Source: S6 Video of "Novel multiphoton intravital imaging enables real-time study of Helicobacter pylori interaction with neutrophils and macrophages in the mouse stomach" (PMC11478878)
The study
The authors open the stomach of living, anaesthetised mice, hold the inner gastric mucosa under a suction-ring window and film immune cells by multiphoton microscopy with live drift correction, at early and late times after oral infection with H. pylori.

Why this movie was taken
It is part of the imaging of resident macrophages in infected mucosa. The mouse is a CX3CR1-GFP reporter, infected for 24 h. Green is GFP in CX3CR1-expressing cells, which the paper treats as resident macrophages; red is RFP-labelled H. pylori. The first part shows the fluorescence images; the second part shows a 3D reconstruction with rendered green and red surfaces. Live stacks were taken over 30-40 µm depth with 2-3 µm z-steps. A clock is printed (0:45 in the first usable frame, 17:04 in the last; units not given, probably min:s). Scale bar 10 µm.

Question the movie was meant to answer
How do macrophages look and behave in the living mucosa 24 h after infection, and where are the bacteria relative to them?

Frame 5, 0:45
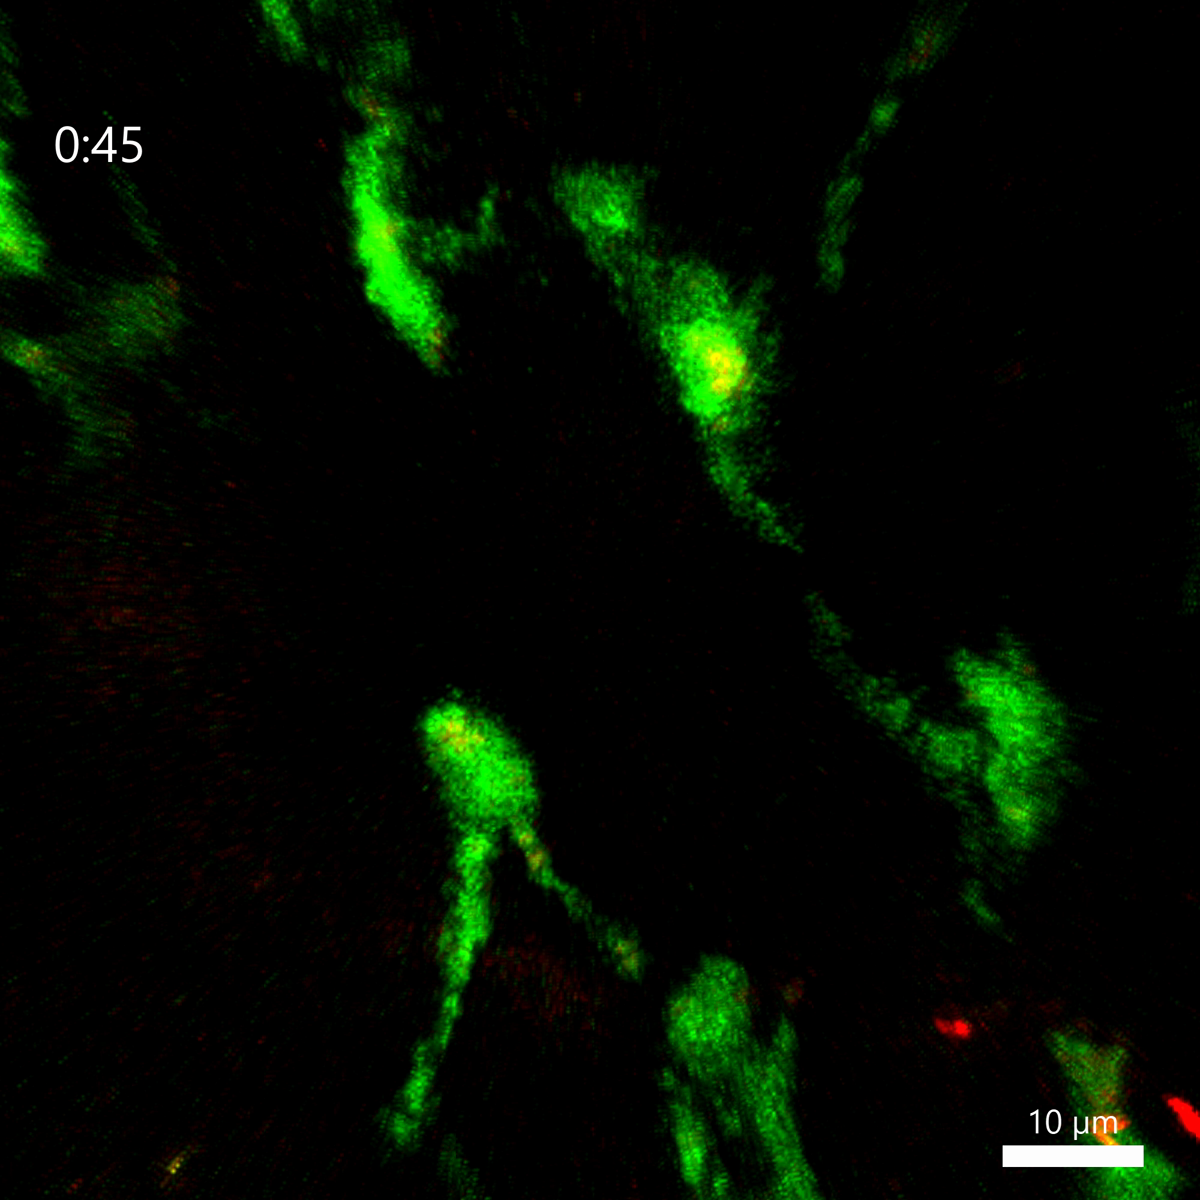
The resident macrophages of the stomach lining normally occupy the lamina propria, the thin connective tissue between gastric glands, where they sample their surroundings and clear debris and microbes that get past the epithelium. *H. pylori* lives mainly in the mucus and glands (PMC6497225), so a macrophage usually meets it only if bacteria or their products cross that barrier. Here GFP reports *Cx3cr1* promoter activity and RFP marks the bacteria; the movie asks whether, 24 h into infection, these cells crawl, probe or take up bacteria.

The macrophages are spread and branched rather than rounded. One has a body about 10 µm long and sends out two processes, the longer over 20 µm, and others are elongated around an unlabelled space roughly 30 µm wide, probably a gland or pit whose epithelium carries no label. In the one image update since 0:00 the cells shift together by about 3 µm, and a compact macrophage beside that space now shows a faint process over 10 µm long, more likely refocused than grown.

Compact RFP objects are few. One, about 2–3 µm long and so the size of a single bacterium (about 2.3 by 0.7 µm; PMC10058440), lies some 6 µm from the nearest macrophage among fainter specks, a few of which overlap that cell. Brighter objects at and beyond that cell were absent at 0:00. Weaker RFP-channel signal overlaps several macrophages, strongest in one cell body; it could be ingested bacterial material, but autofluorescent lysosomes or GFP bleed-through could look the same.

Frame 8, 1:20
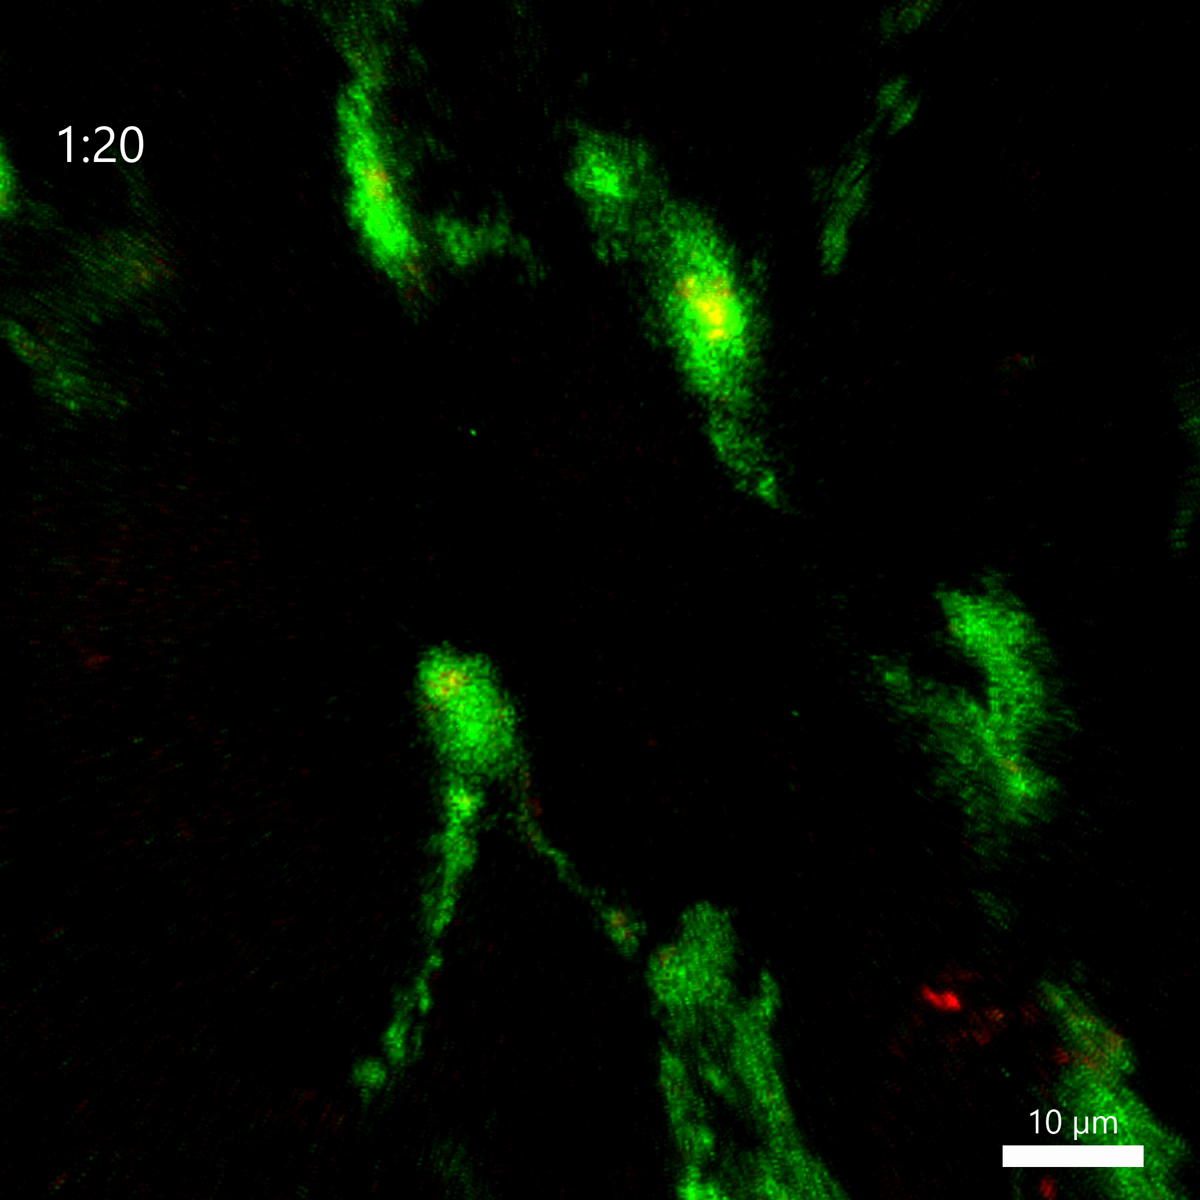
The macrophages are holding their places while the tissue around them shifts. The same image is held to 1:08; at the next update most of the GFP-positive cells are displaced about 3–4 µm in the same direction, with their spacing largely kept. Crawling cells would not move in unison like this, so breathing, gut-wall contraction or residual drift is the likely cause.

The cell beside the unlabelled space loses roughly 10 µm of its faint process. That process was absent at 0:00, appeared at 0:45 and now fades as outlines change across the field, so it has probably slipped in and out of the imaged depth rather than grown and retracted. The two-pronged cell keeps both arms.

The RFP-channel signal travels with the macrophage bodies that carry it, so it belongs to those cells, but this does not separate ingested bacteria from autofluorescence or bleed-through. The free bacterium-sized object shifts only about 2 µm, perhaps because the tissue deformed unevenly. The bright RFP objects at and beyond the neighbouring macrophage, seen only in the 0:45 image, are gone; uptake cannot be inferred from that, and drift through the imaged depth or along a vessel or gland is as likely.

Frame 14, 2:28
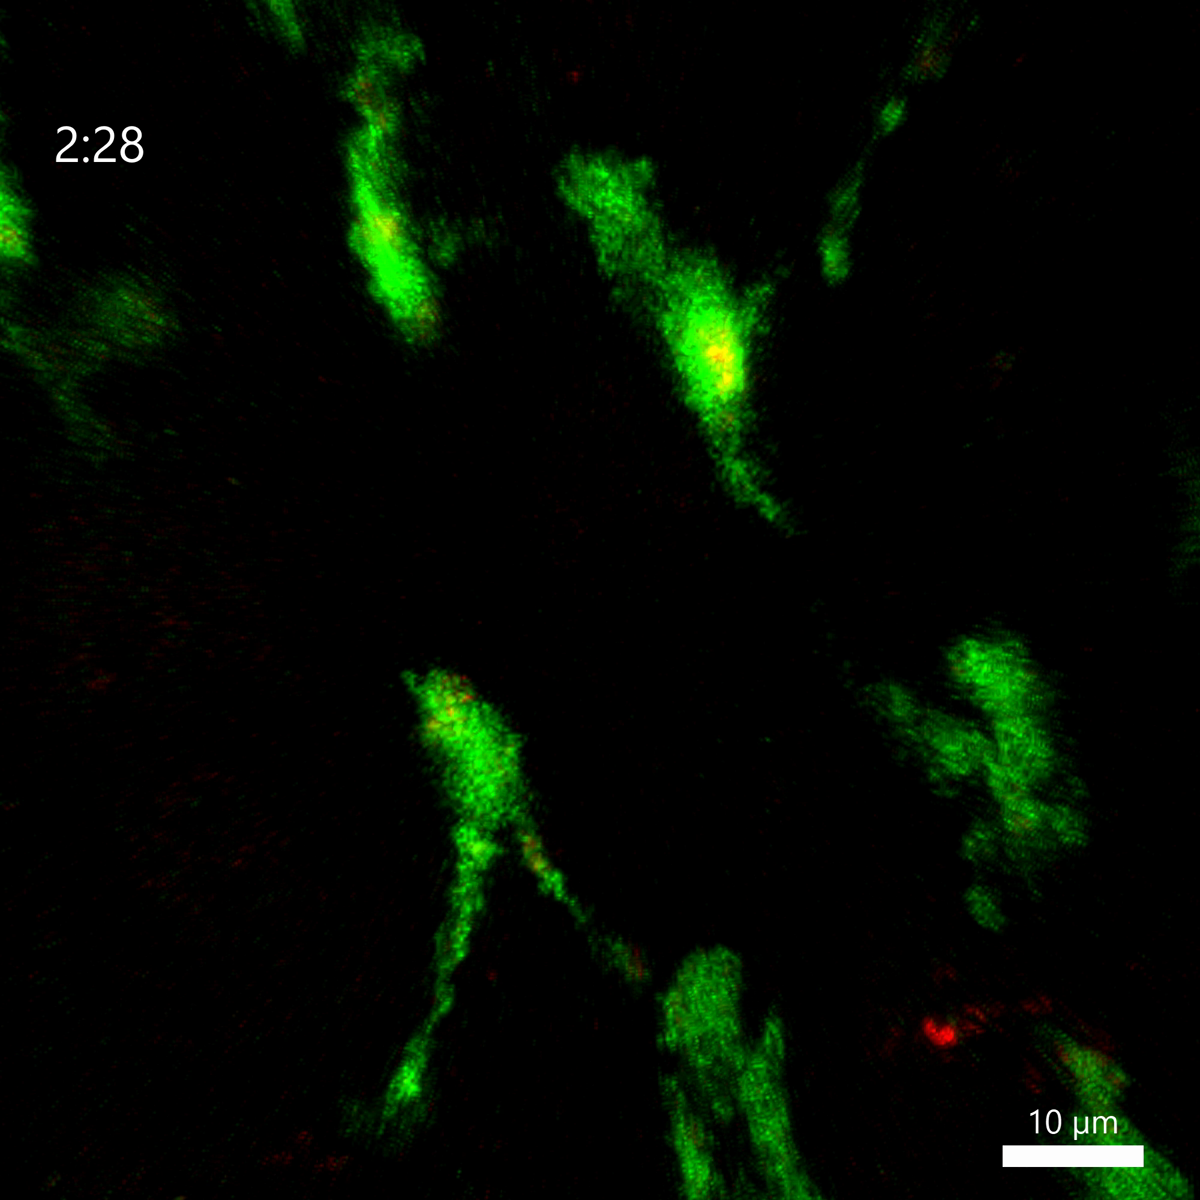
The macrophages remain anchored, and their only clear movement is again passive. Over two image updates, most bodies and the free bacterium-sized RFP object shift about 2–3 µm the same way, so the object is probably held in tissue or mucus that moves with them. A new image comes only about every 34 s, so faster movements, including breathing, cannot be followed directly.

Some fine extensions may be remodelling. The side branch next to the elongated macrophage at the gland edge shrinks over two successive updates to a short stub, as expected for retraction or for slipping out of the imaged depth. The two-pronged cell keeps both arms; its long arm straightens and its body gains a small point, either probing or deformation by the tissue.

The macrophage nearest the RFP object stays about 6–7 µm away and sends no visible process toward it, so there is no sign of pursuit or uptake yet. The RFP-channel signal inside macrophage bodies persists, its origin still unresolved.

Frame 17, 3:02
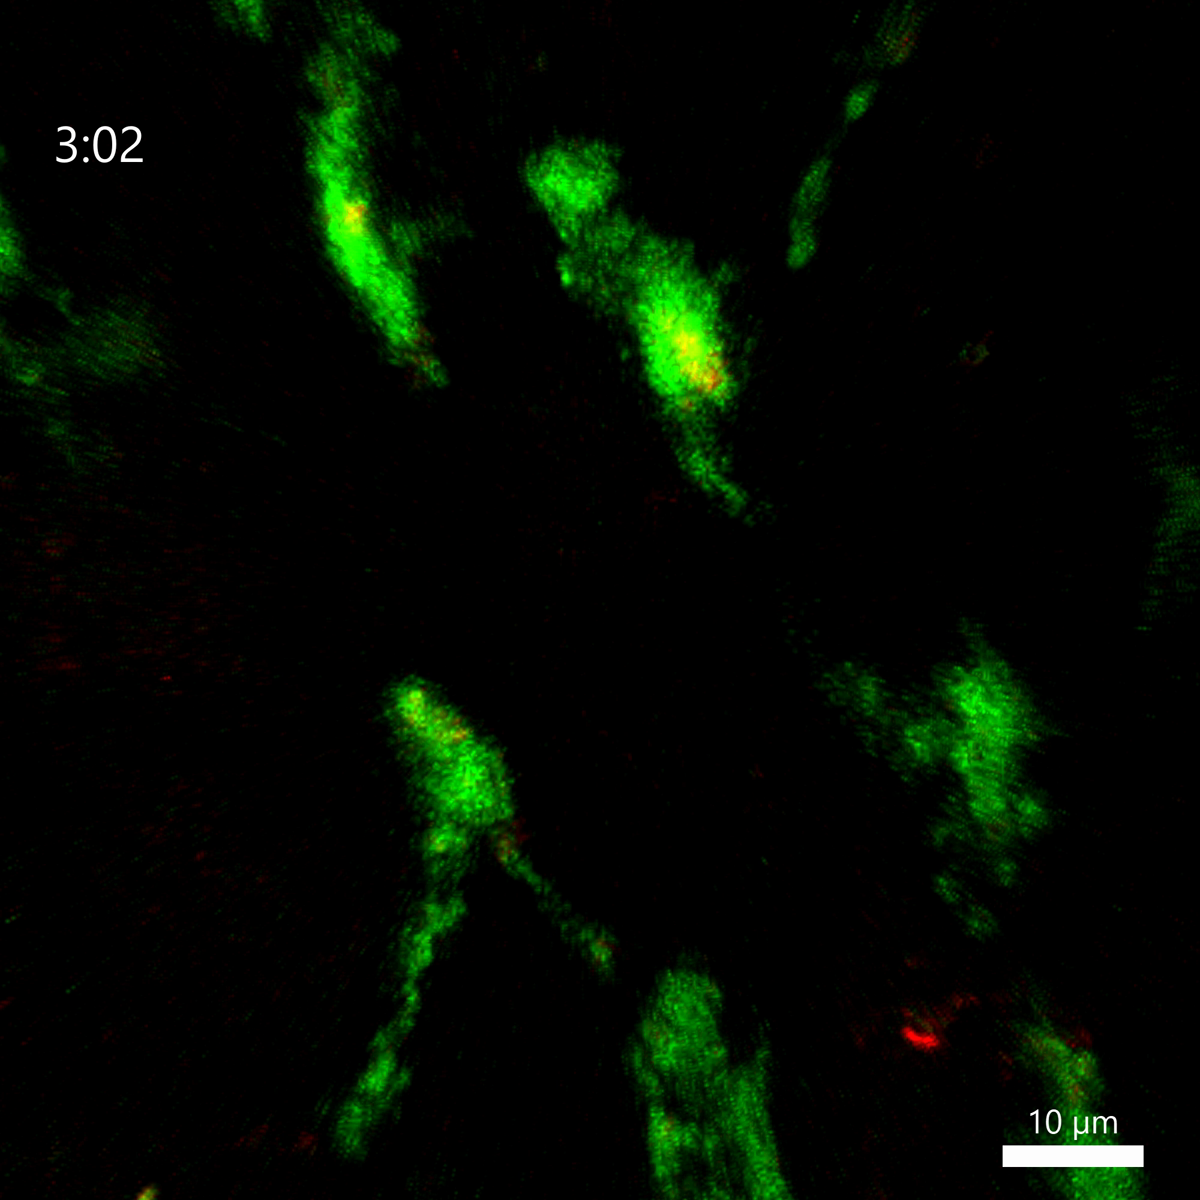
The macrophages stay anchored, while some of their edges change shape in the single image update of this interval. Cell bodies again move together by about 2 µm, those above the unlabelled space and those below it drifting slightly apart, as if the tissue were stretching or changing depth.

The elongated macrophage at the gland edge now ends in a narrow tip reaching about 5 µm farther from its bright spot. Actin-driven probing could produce this, but so could a slight tilt or change of depth that brings an existing tip into view. Its side branch, reported earlier as shrinking, is again continuous with the body and about 4 µm long, so permanent retraction now looks unlikely. The neighbouring macrophage loses its small side spike, yet the RFP-channel signal stays within its body.

The free bacterium-sized RFP object looks more curved but remains about 7 µm from the nearest macrophage. No process reaches it, so there is still no evidence of pursuit or uptake.

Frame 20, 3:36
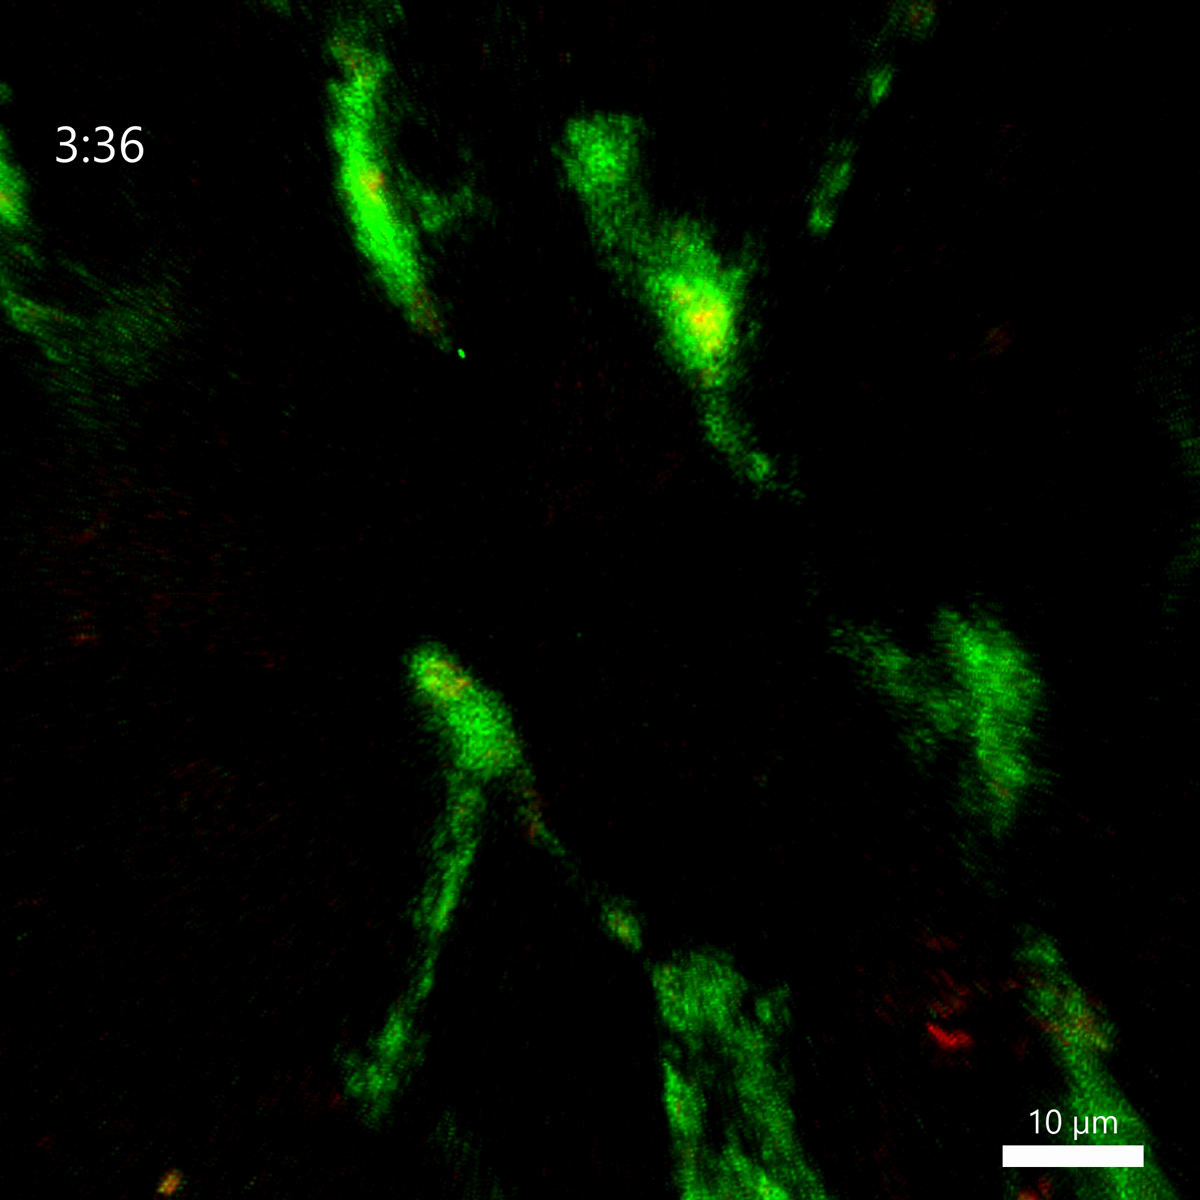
The macrophages remain anchored, with no independent crawling: in one image update, most GFP-positive bodies move together by about 2–3 µm while keeping their layout. The bacterium-sized RFP object moves about 2 µm but not in quite the same direction, so the tissue or mucus holding it probably deforms unevenly.

The elongated macrophage at the gland edge keeps most of its recently extended tip, and its side branch becomes denser and more forked. The two-pronged cell keeps both arms; its short arm, thinner midway, now ends about 2 µm from the neighbouring macrophage. These changes could be probing, but several cells change outline at once, including one that shows a longer continuous body, so a new depth is at least as likely.

In the macrophage with the strongest RFP-channel overlap, this signal now lies nearer the body centre than the edge. Vesicle transport could do this, as could a different optical section, and its identity remains unresolved. The free object stays about 6 µm from the nearest macrophage, with no visible engulfment.

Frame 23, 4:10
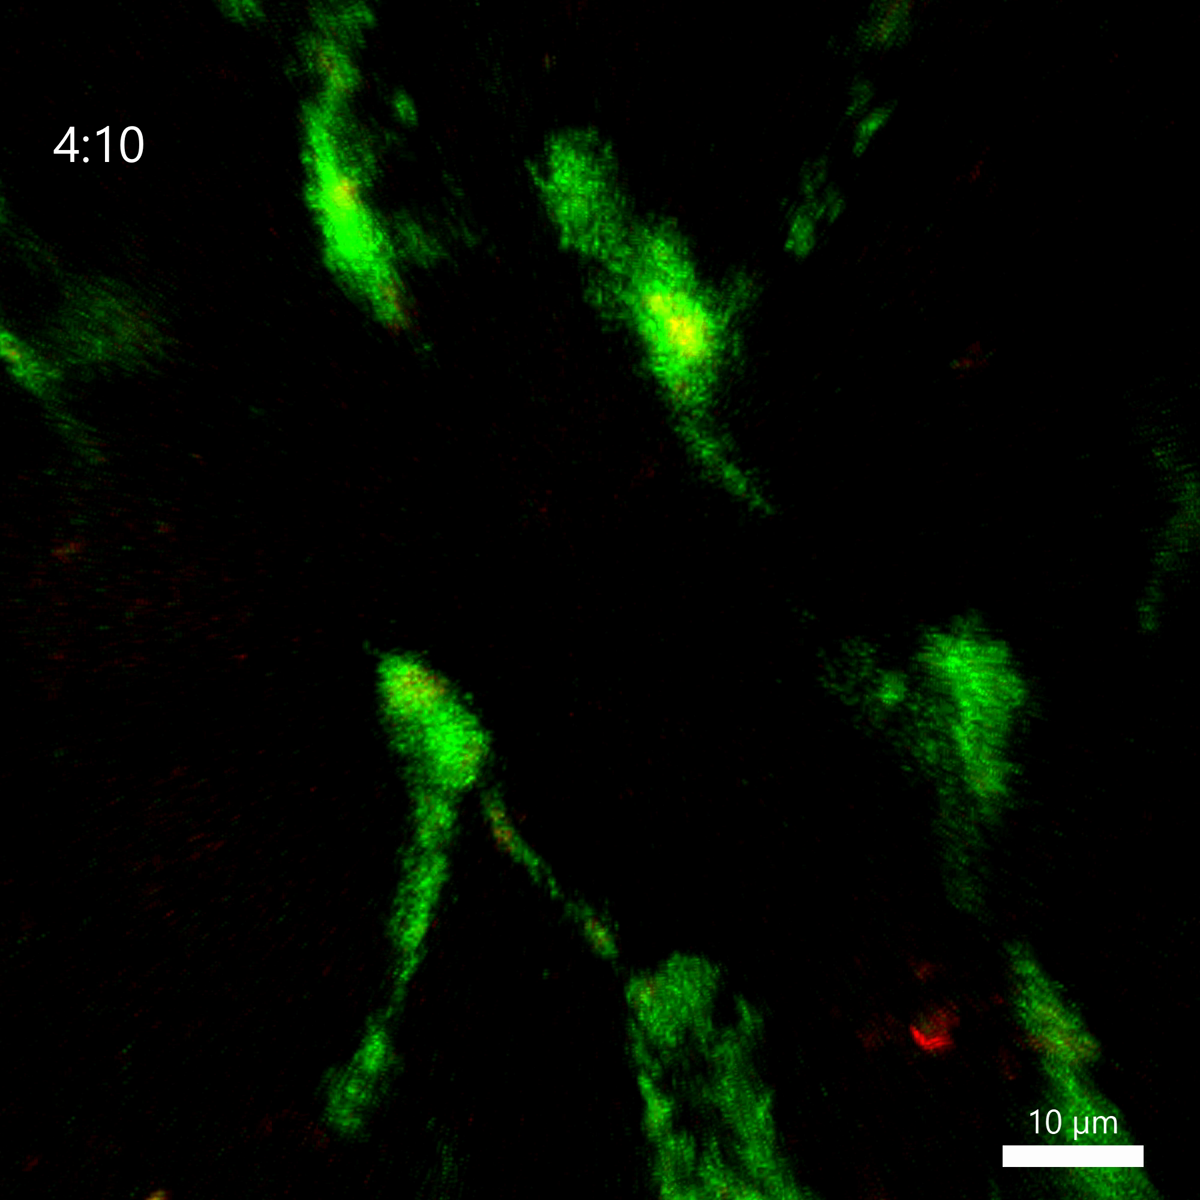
The macrophages continue to hold their positions as a loose network. In the one image update of this interval their bodies again slide together by about 2 µm, so none is crawling.

The two-pronged cell's short arm, previously thin midway, is now a nearly continuous strand ending within about 2 µm of its neighbour. Its end has not advanced relative to that neighbour, so the existing arm has probably come into better focus. The triangular macrophage beyond the unlabelled space shows a faint tail several µm nearer the cell below, while its side branch dims. Depth change fits this mixed gain and loss, though probing remains possible. The forked branch at the gland edge fades again, so its earlier thickening was probably not lasting growth.

The free RFP object is more sharply bent and about 5 µm from the nearest macrophage. Free-swimming *H. pylori* can cover many micrometres per second, so an object still here after several updates is probably trapped, attached or non-motile. No macrophage visibly engages it.

